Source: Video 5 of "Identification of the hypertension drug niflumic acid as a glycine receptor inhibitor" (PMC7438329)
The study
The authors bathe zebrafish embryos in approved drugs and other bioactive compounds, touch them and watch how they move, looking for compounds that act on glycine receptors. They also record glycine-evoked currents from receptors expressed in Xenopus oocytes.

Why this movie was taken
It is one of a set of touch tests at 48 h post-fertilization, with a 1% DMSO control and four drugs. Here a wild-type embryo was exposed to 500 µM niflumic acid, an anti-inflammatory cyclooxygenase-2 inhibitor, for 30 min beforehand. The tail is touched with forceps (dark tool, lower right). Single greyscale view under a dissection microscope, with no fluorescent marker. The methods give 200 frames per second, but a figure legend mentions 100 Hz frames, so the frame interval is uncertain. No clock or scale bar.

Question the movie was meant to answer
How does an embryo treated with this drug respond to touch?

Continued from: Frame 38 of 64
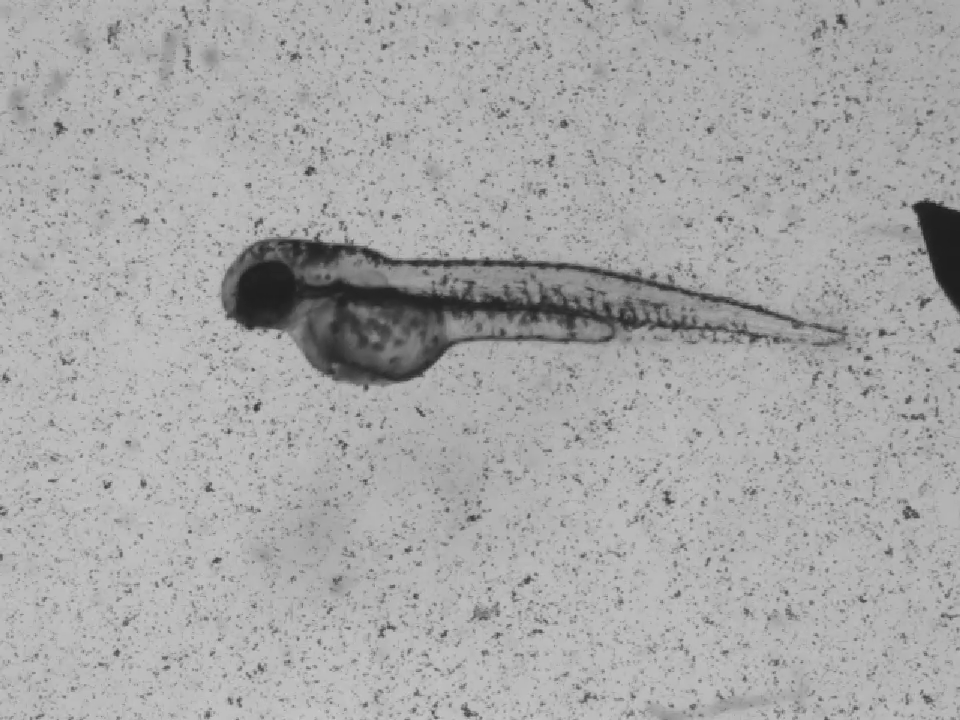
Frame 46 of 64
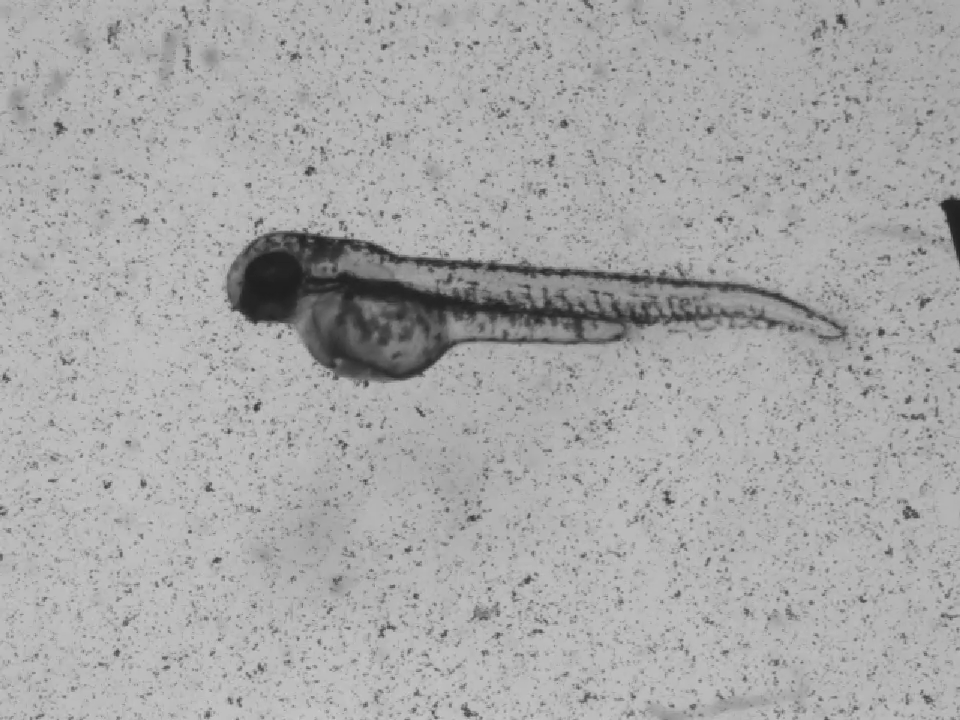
The embryo now carries one slow ventral bend toward its tail but produces no swimming stroke. The trunk behind the yolk straightens and rises dorsally while the tip stays almost in place, so the bend leaves the mid-trunk, concentrates in the distal tail and sharpens. Most of this shift occurs by about frame 41, then the bend deepens slowly.

A relaxing, elastic trunk moving against water, with the thin tail lagging behind, could do this. So could weak activity in ventral muscle reaching the caudal segments; because the embryo now lies almost exactly on its side, with its eyes overlapping, contraction of one flank alone would not bend the tail in this plane. The forceps keep withdrawing as the bend sharpens, making suction from the tool a weaker explanation.

Snout-to-tail distance falls by only about 1%, which curvature can explain, so bilateral contraction has not visibly returned. Untreated embryos reach about 30 swimming beats per second by 36 h (PMC4925712), or a bend every 17 ms or so, and this study's control reverses its tail about every two frames. Here, eight frames, 40 to 80 ms, pass without a reversal or forward movement, so effective rhythmic swimming remains absent.

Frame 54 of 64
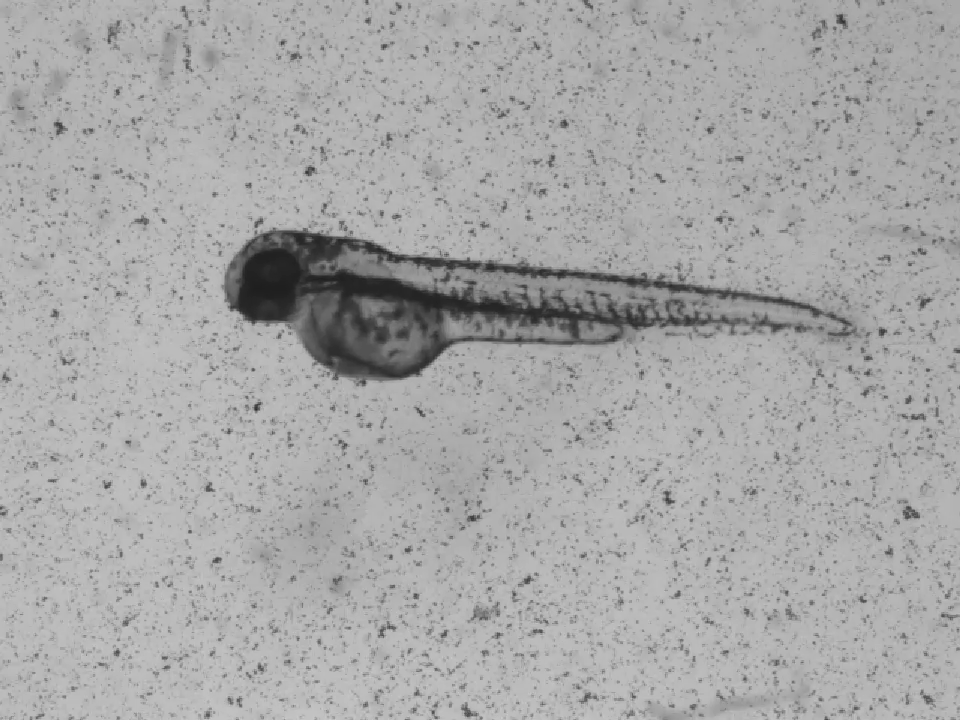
The embryo is returning to rest rather than starting another stroke. The distal tail unbends gradually and without reversal: the remaining curve flattens and shifts closer to the tip while the trunk just ahead of it settles ventrally. This steady decay suits an elastic notochord and fin fold recoiling against water as muscle tension fades. It favours the passive-lag explanation for the caudal bend somewhat, although slow relaxation of contracted caudal muscle would look similar.

Snout-to-tail distance grows by roughly 1 to 2%, which unbending can explain, so there is no sign of renewed bilateral contraction. The two eyes separate slightly in view, suggesting that the head is rolling back a little.

About 40 frames have now passed since evident contact, 0.2 to 0.4 s. Untreated embryos of this age usually swim well away within that time; this one has made one brief bend, shortened and relaxed almost in place. That fits disrupted left-right alternation, but movement alone cannot identify the glycine receptor as the target.

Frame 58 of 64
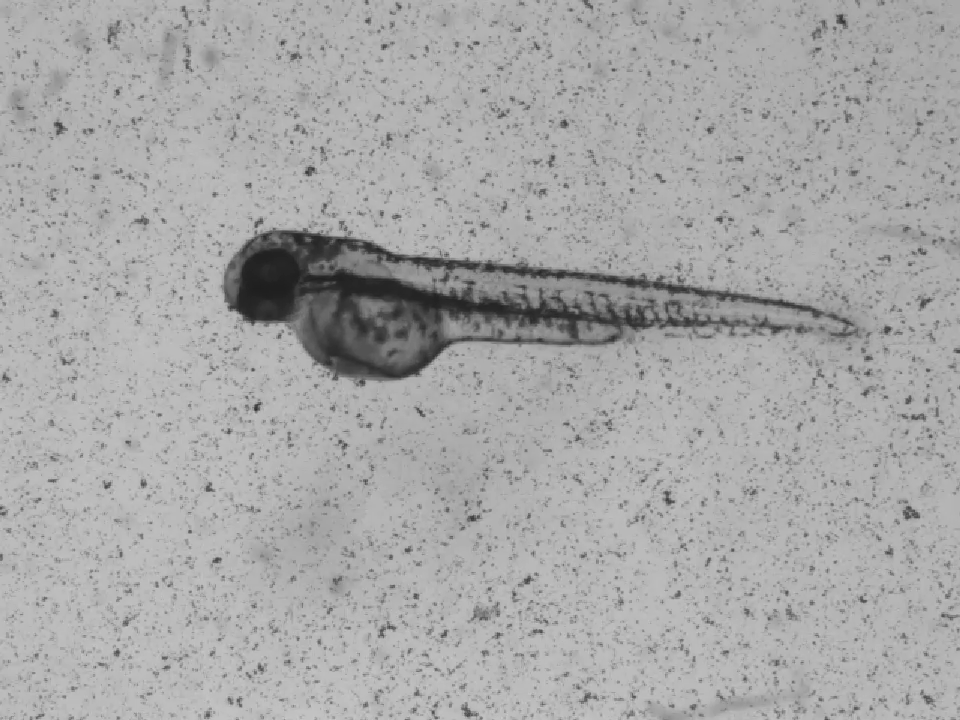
The embryo is almost at rest, with its axial muscle apparently close to relaxed and no second motor bout beginning. Over these four intervals, 20 to 40 ms, head, yolk and trunk hold their places, while the remaining ventral curve of the distal tail flattens only slightly. Snout-to-tail distance changes by less than 1%. This slowing drift suits the last elastic recoil of the notochord and fin fold against water, though weak residual tone in caudal muscle cannot be excluded.

The quiet ending shows that the drive set off by touch has died away rather than settling into tonic contraction or repeated convulsions. Weak crossed inhibition could therefore disorganize the bout without making the resting circuit spontaneously active. A weakened excitatory drive or muscle could also leave a brief, ineffective response; the earlier shortening favours co-contraction, but head roll keeps that inference tentative.

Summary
In zebrafish, skin sensory neurons excite spinal and hindbrain circuits that drive trunk muscle on one side, while commissural glycinergic neurons silence the other, giving alternating bends. Times assume 5 to 10 ms per frame. The drug is most likely 200 µM nifedipine: the control is the second file of the set, so this file is Video 4, described as a dorsal bend on touch.

This embryo lay still until the approaching forceps lifted its tail slightly, reaching it visibly at about frame 13 (60 to 120 ms). Until frame 17 the tail bent passively. At frames 18 to 20, starting 25 to 50 ms after contact, the embryo arched its back: head and tail rose dorsally, the head tipping back by about 33 degrees, and snout-to-tail distance fell by about 15%. Sensory drive, transmission and muscle therefore worked at least partly.

The arch did not reverse. By frame 30 the tail had straightened, but the head stayed retracted and the body about a tenth short, probably through bilateral contraction. Between frames 31 and 37 the head came down and the body lengthened by about 7%. A slow ventral bend then moved tailward and faded, probably mostly by elastic recoil, leaving the embryo nearly at rest by frame 58 (285 to 570 ms), within about 3% of its original length. It never swam away.

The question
The embryo responds to touch, but with one dorsal arch, a shortening and relaxation almost in place, instead of an escape. The movie answers the behavioural question clearly for this embryo: frames 18 to 20 show the response, and frames 22 to 58 show no alternation or forward swimming. The control embryo of the same set reverses its tail about every two frames and leaves the field about 14 frames after contact.

It answers the mechanism only partly. A dorsal arch with shortening means that left and right muscle act together, and the strychnine embryo of the set also shortens with its head drawn back, so weakened glycinergic inhibition is a good candidate. A direct drug effect on muscle, or on calcium channels in the circuit, would also fit. This is one embryo, and the drug is inferred from file order and behaviour.

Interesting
First, the body arches dorsally rather than to one side: the head rotates in the plane of view while the eyes keep their offset. Bilateral drive may favour dorsal muscle, or the yolk may stiffen the ventral side. I am confident of the direction but not its cause. Muscle calcium imaging of dorsal and ventral myotomes on both sides would test this.

Second, the embryo ends rolled relative to its start: two offset eyes at frame 1 largely overlap at frames 38 and 58. Most of the roll comes after the arch, in frames 21 to 24 and again during relaxation. Unequal muscle activity or contact with the forceps could cause it. Paralysed embryos pushed the same way would separate these.

Third, the contraction is brief and single, with no second bout by the end of the movie, whereas the strychnine embryo contracts again within its movie. Nifedipine's block of calcium channels might limit repeated firing, or its block of inhibition may be partial. Paired left-right motor nerve recordings across doses of both drugs could distinguish these.

